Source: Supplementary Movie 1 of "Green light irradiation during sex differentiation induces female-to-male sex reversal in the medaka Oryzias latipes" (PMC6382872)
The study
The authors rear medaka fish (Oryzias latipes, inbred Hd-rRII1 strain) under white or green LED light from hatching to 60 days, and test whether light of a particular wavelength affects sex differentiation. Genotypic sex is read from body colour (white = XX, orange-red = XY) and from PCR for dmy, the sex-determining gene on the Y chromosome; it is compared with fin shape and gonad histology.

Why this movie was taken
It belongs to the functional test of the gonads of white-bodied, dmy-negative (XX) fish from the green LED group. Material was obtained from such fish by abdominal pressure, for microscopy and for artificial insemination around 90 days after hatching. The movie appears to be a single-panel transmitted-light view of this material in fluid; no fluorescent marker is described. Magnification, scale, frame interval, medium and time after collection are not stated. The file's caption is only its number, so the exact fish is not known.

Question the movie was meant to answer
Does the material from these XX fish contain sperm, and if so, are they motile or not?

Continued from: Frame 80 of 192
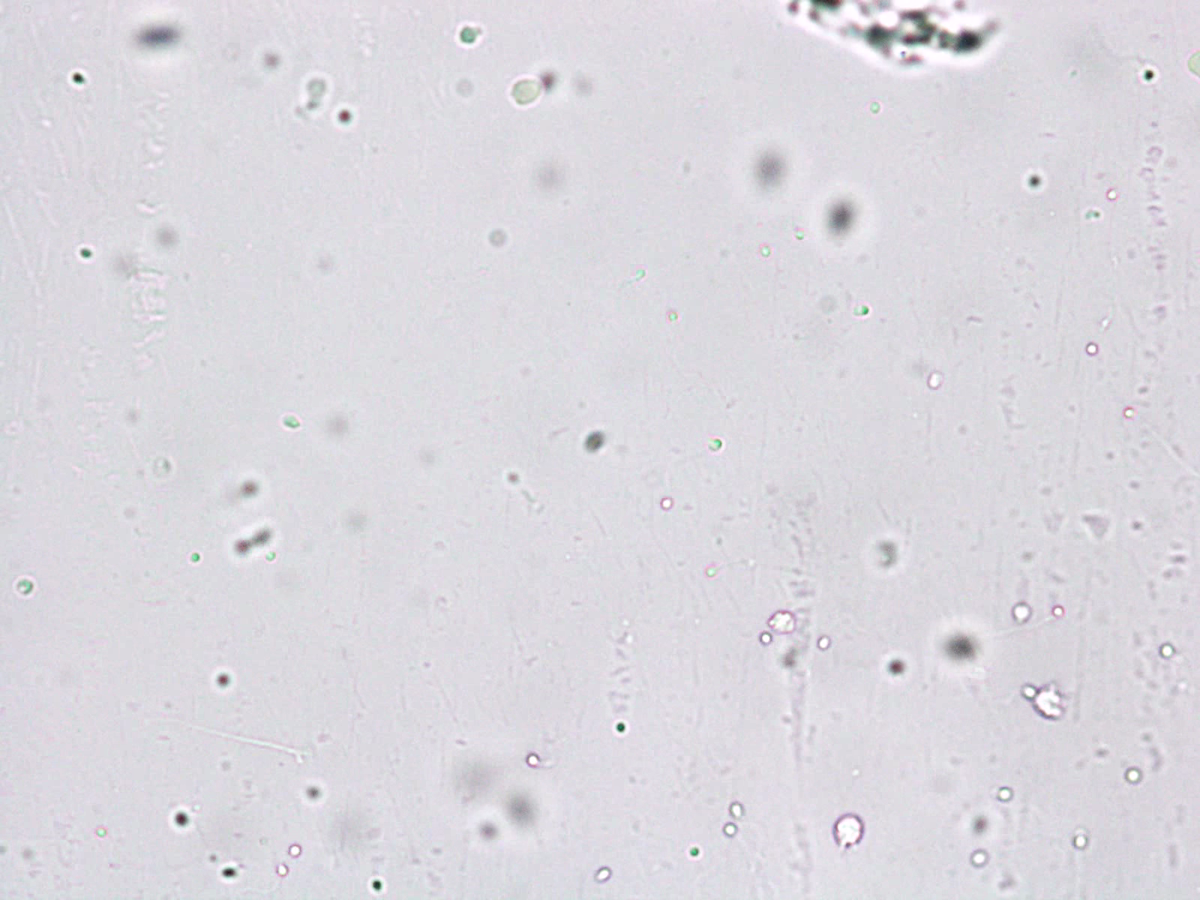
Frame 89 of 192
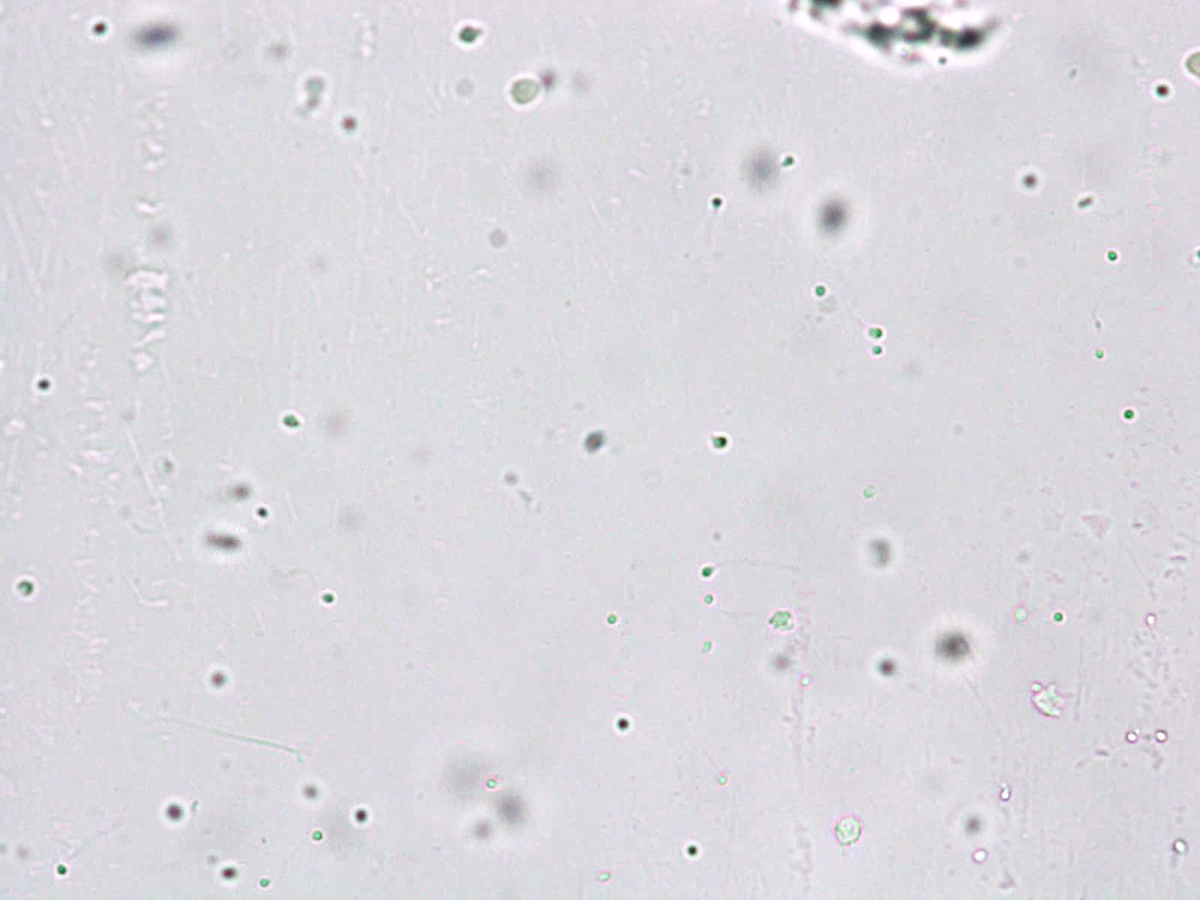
The XX-derived sperm are still propelling themselves, and one now gives a better hint of flagellar bending. Beside the blurred pair, a head swims steadily away, and in the current view a thin, wavy thread trails behind it, opposite to its heading. This is the shape expected if bends travel along an active axoneme, although successive beats cannot be followed.

Its neighbour swims obliquely across the pair and emerges on the far side without being stopped, probably at another depth. The pair keeps advancing the opposite way, its tilt still reversing. Elsewhere, three sperm take roughly the same heading at different speeds, and the fastest passes close beside the slowest, again showing unequal thrust rather than flow.

The two thread-bearing heads have not progressed, and their threads fade as focus shifts. While visible, these threads keep nearly the same line from frame to frame, unlike the wavy tail of the swimmer, which supports idle flagella. A separate straight line with no head also stays fixed; that one is probably a scratch or fibre.

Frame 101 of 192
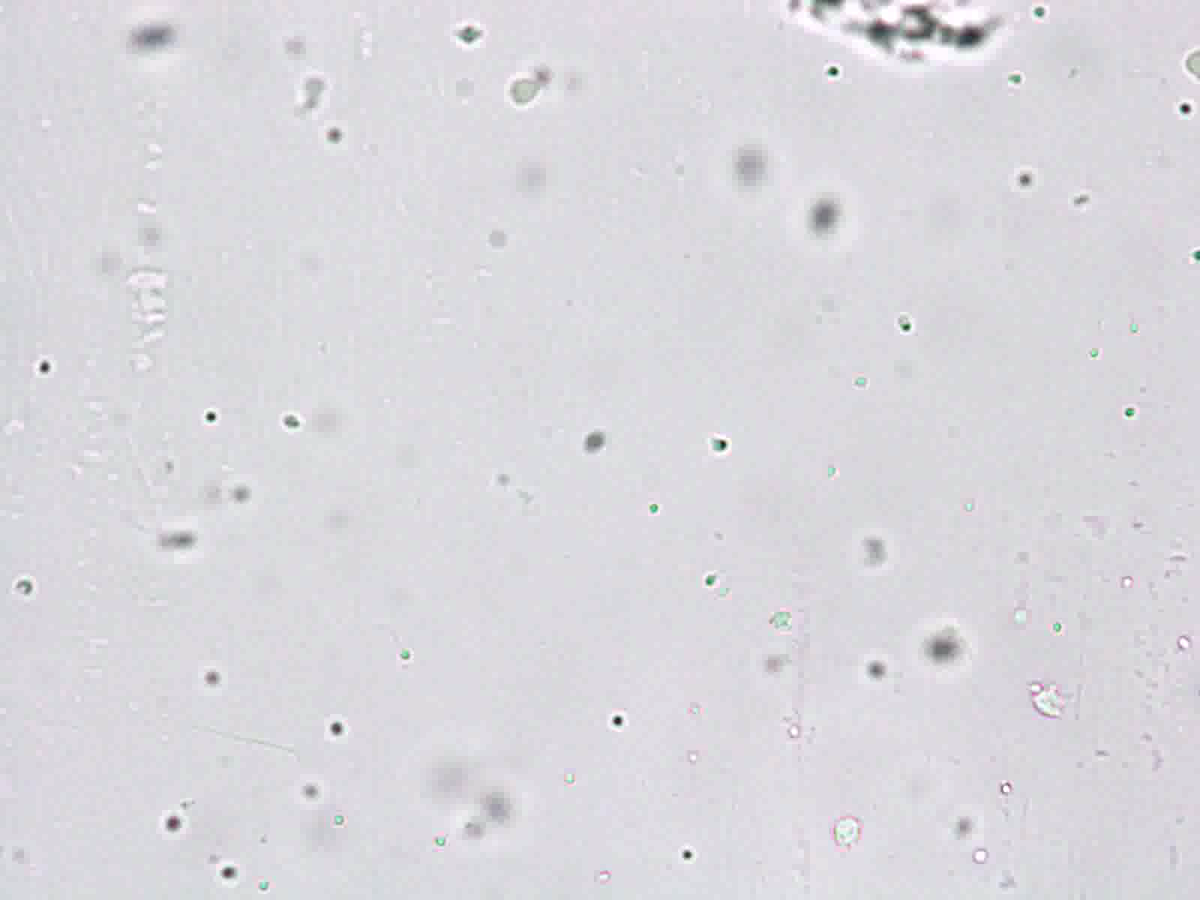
The XX-derived sperm now give the best evidence so far of an active flagellum. Behind the head that swam away from the blurred pair, the thread changes from shallow waves to a deeper S-shaped bend, then to a sharper angle before fading, all within the first few frames of the interval, while the head advances at nearly steady speed. A rigid or passively dragged filament would be unlikely to reshape like this, so dynein is probably sliding axonemal microtubules in active bends. Beat frequency remains unresolved, because the shape changes completely from one frame to the next.

Two sperm in the upper field diverge on nearly straight paths, one covering about 1.4 times the other's distance. The slower crosses a large blurred body undeflected, probably at another depth. Thrust therefore persists, with no general slowing to suggest ATP is running out.

The blurred pair tips one way and then the other in nearly every successive frame as it advances, so the rocking is fast, at the limit of what the frames can follow, and probably driven by the beat. The long straight line stays fixed among the swimmers, as a scratch or fibre would. Several heads still do not progress.

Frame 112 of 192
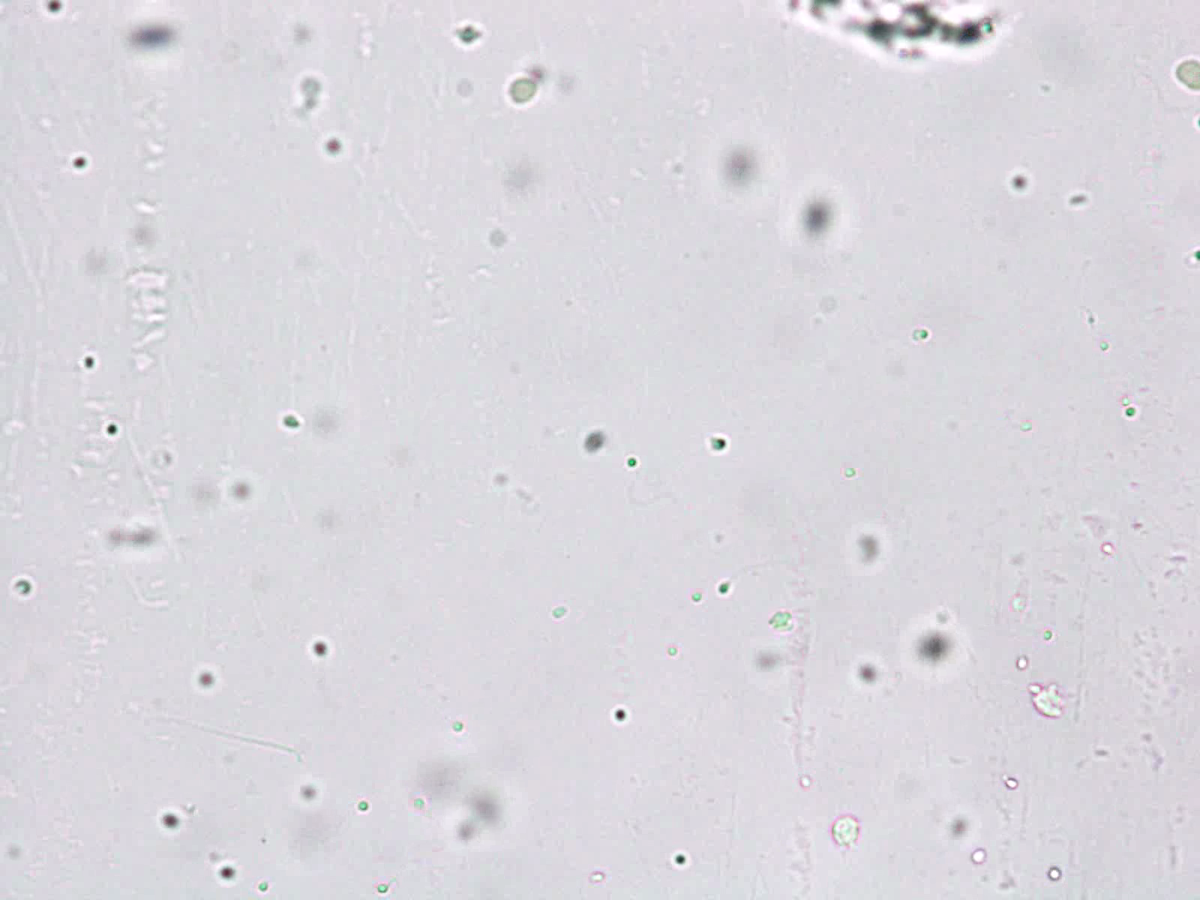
The XX-derived sperm keep propelling themselves, and one shows how a turn arises without loss of thrust. Its path first rises slightly, then bends the other way into a shallow arch, while its head keeps advancing. An asymmetric beat, or contact with the glass, could produce this curve. A second sperm approaches more slowly on a parallel, undulating course, covering less than half its distance, and neither visibly turns toward the other.

Below them, the sperm that showed the reshaping flagellum continues on a nearly straight path, though its thread is no longer visible. A neighbour swims the opposite way at similar speed. Both cover about eleven times the background drift, so motility is not visibly declining.

The blurred pair still tips back and forth in most successive frames while advancing, which fits rapid rocking or rolling driven by the beat; the true rate could be faster than the frames show.

Many fine, straight lines without heads sharpen across the same side as focus shifts and are probably scratches or surface texture. In contrast, one non-progressing head again shows its own long, gently curved thread, still attached as the head slowly shifts, so this cell has a flagellum that is not propelling it. Several heads remain non-progressing.

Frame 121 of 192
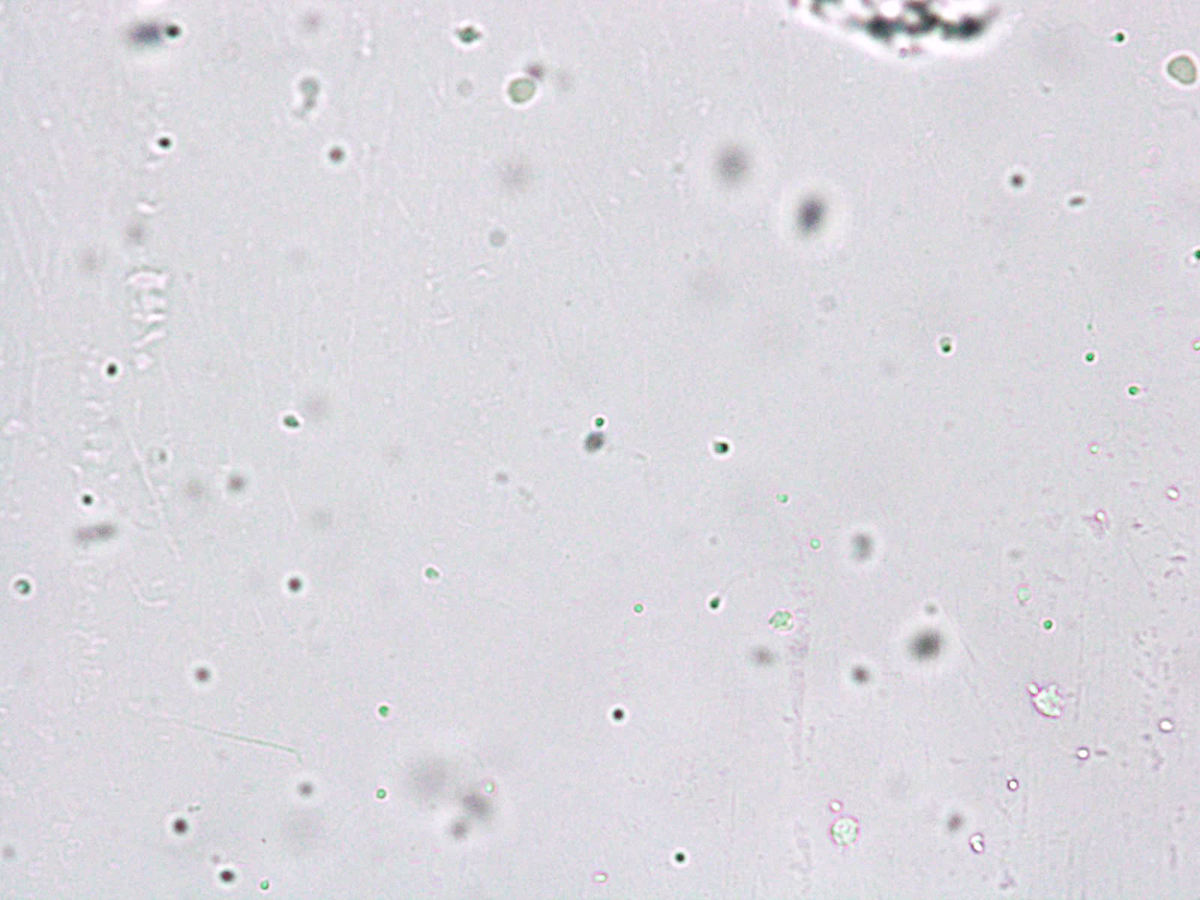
The XX-derived sperm keep generating thrust, and one shows what probably happens when a swimming cell meets an obstacle. It approaches a stationary, slightly out-of-focus body, turns sharply at its edge, then moves off along its side without stopping. Because the turn coincides with the meeting, deflection by contact or by local fluid forces is more likely than chemotaxis, though a spontaneous turn at a different depth is possible. In contrast, another sperm crosses the elongated blurred body without bending its path.

A different outcome appears at the left of the field. The slow, undulating swimmer that approached the arching sperm earlier comes to a halt near the end of the interval, with no other cell touching it, and then holds its place. It has probably stuck to the glass, or its beat has paused.

Lower in the field, two sperm pass each other in opposite directions, one covering about 1.5 times the other's distance, while a neighbour only creeps. A sperm leaving the edge of the dark clump swims almost straight for more than ten times the background drift, so the best swimmers show no obvious loss of power.

The blurred pair reverses its tilt between most successive frames as it advances, so its rocking remains rapid. Several heads still do not progress.

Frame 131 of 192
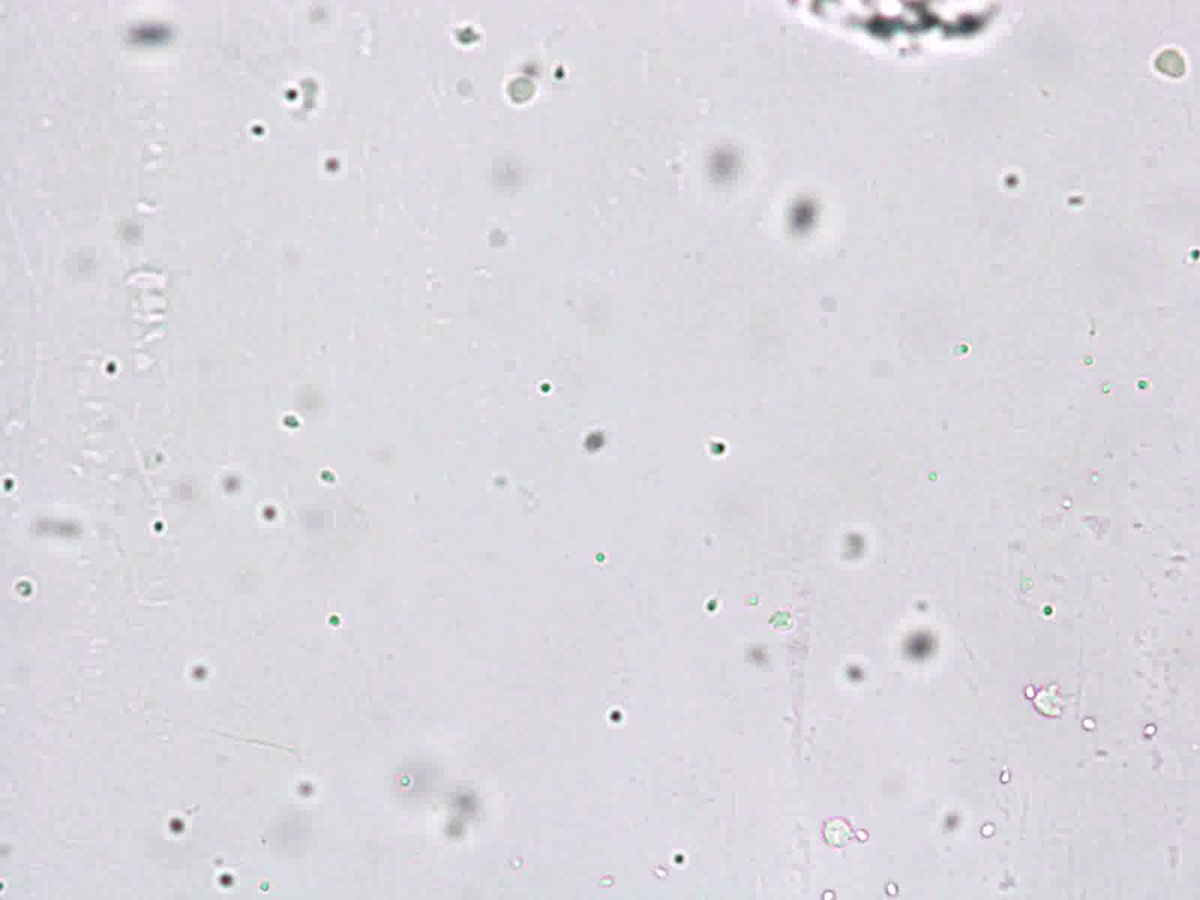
The XX-derived sperm keep swimming, and the one that turned sharply at a stationary body has now left it on a nearly straight, oblique course at fairly even speed. The contact, if there was one, redirected the cell without trapping it or visibly damaging its propulsion. The cell that came to a halt at the left, by contrast, stays where it stopped.

Below it, three sperm take broadly similar headings, but the fastest covers almost twice the distance of the slowest while a neighbour creeps the other way. Shared flow cannot explain this; flagellar power or wall drag probably differs between cells. Another sperm swims away from an elongated blurred body to the edge of an irregular one, about fifteen times the background drift, so strong thrust persists.

A head passes the other elongated pair in the opposite direction without joining it. The pair's tilt reverses between successive frames after that head has moved off, just as it did before the encounter, so the passing cell did not cause the rocking. The earlier tailed sperm and several others remain non-progressing.

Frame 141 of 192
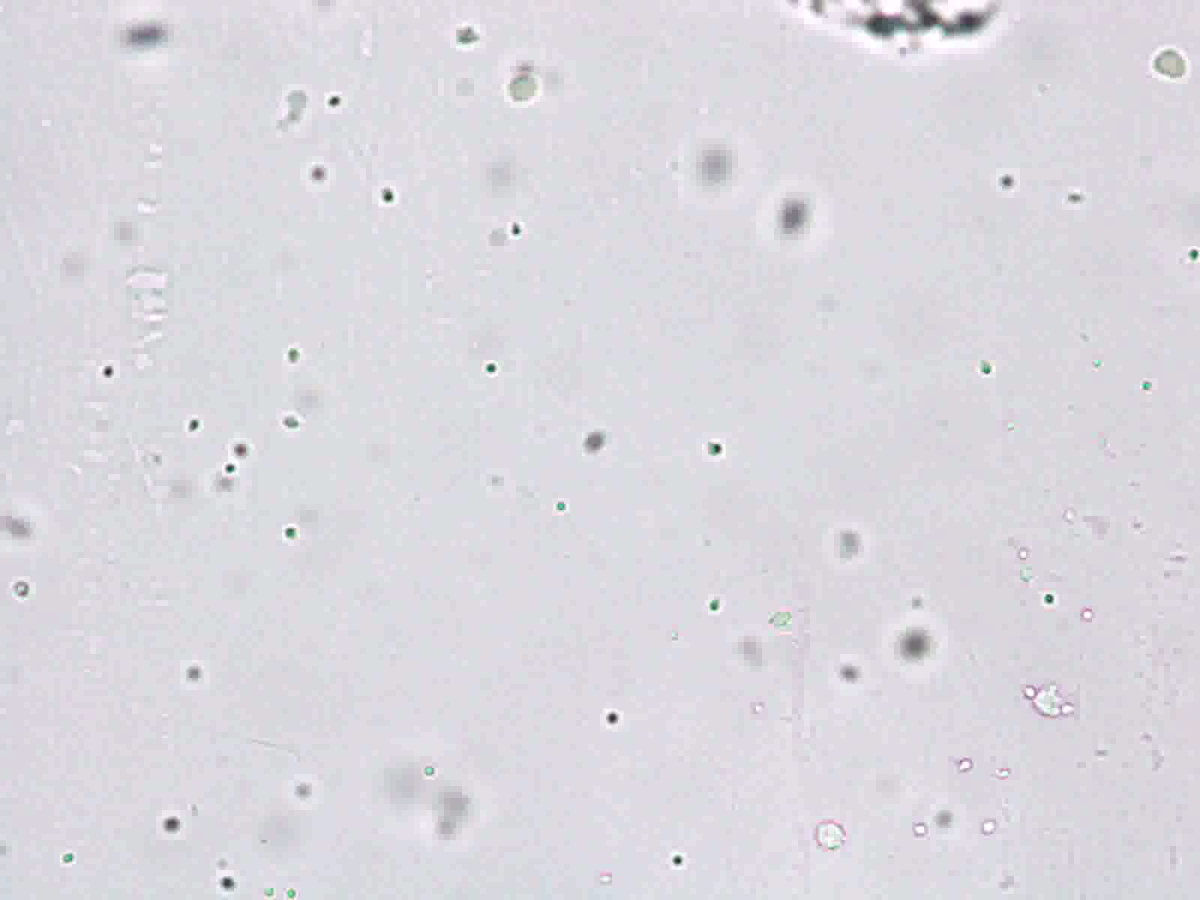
The XX-derived sperm keep swimming, and two meetings have different outcomes. One sperm reaches the edge of a non-progressing oval head, skirts it and continues on a slightly altered heading with no clear loss of speed. The oval head does not shift, so it is probably stuck to the glass; contact or local fluid forces could explain the small bend, though the two may only overlap at different depths. Another sperm reaches the irregular bright body, which already has one head at its side, and stays at its edge. This supports adhesion or pushing in place there, perhaps through a sticky surface, although whether its flagellum still beats cannot be seen.

Elsewhere, two close neighbours part: one runs straight on an oblique course while the other bends away. A third sperm covers about twice the distance of one on a similar heading, so thrust remains unequal. The blurred pair nears the field's edge, its tilt still reversing between successive views.

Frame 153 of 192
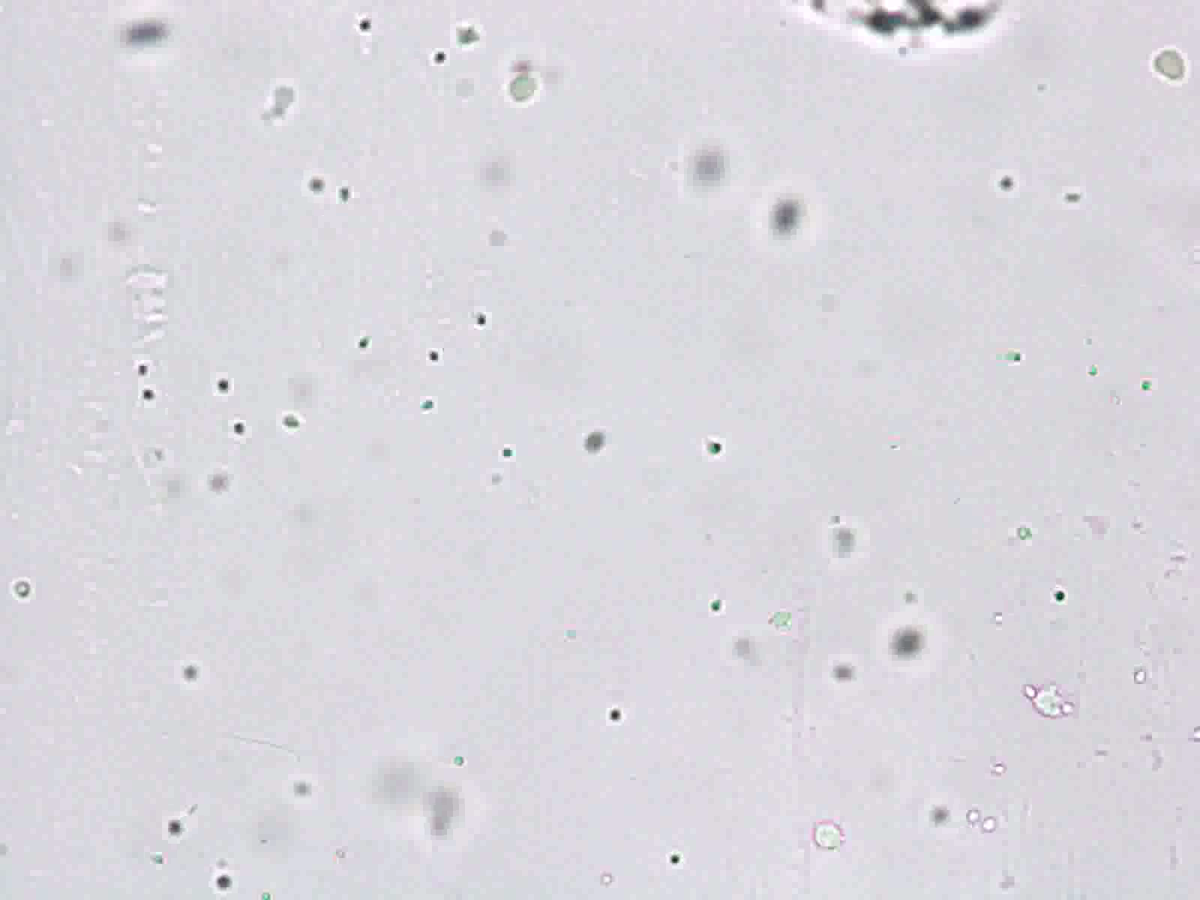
One sperm in this XX-derived sample stops holding its place and starts to swim, so a non-progressing head need not be dead. This cell at the left of the field is the one that swam in and halted earlier; it has stayed fixed for about 30 frames while the background drifts slightly. Near the end it moves off against that drift, covering several times its distance and going about twice as fast as when it arrived. Probably its beating flagellum freed it from the glass, although a paused beat could have resumed. Mouse sperm also tether to surfaces and detach spontaneously with little change in beat (PMC4354980). Another sperm is approaching but is still several head-widths away when the movement begins, so a push is unlikely. My earlier counts of non-progressing heads are therefore not counts of immotile cells.

Nearby, a sperm passes the oval head and continues without stopping; the oval head again stays put. Another leaves a slower neighbour behind after a close pass, and a third keeps nearly constant speed, arguing against widespread ATP exhaustion. Two heads remain beside the irregular bright body, supporting lasting adhesion. The blurred pair has left the field, so its tilt rate stays unresolved.

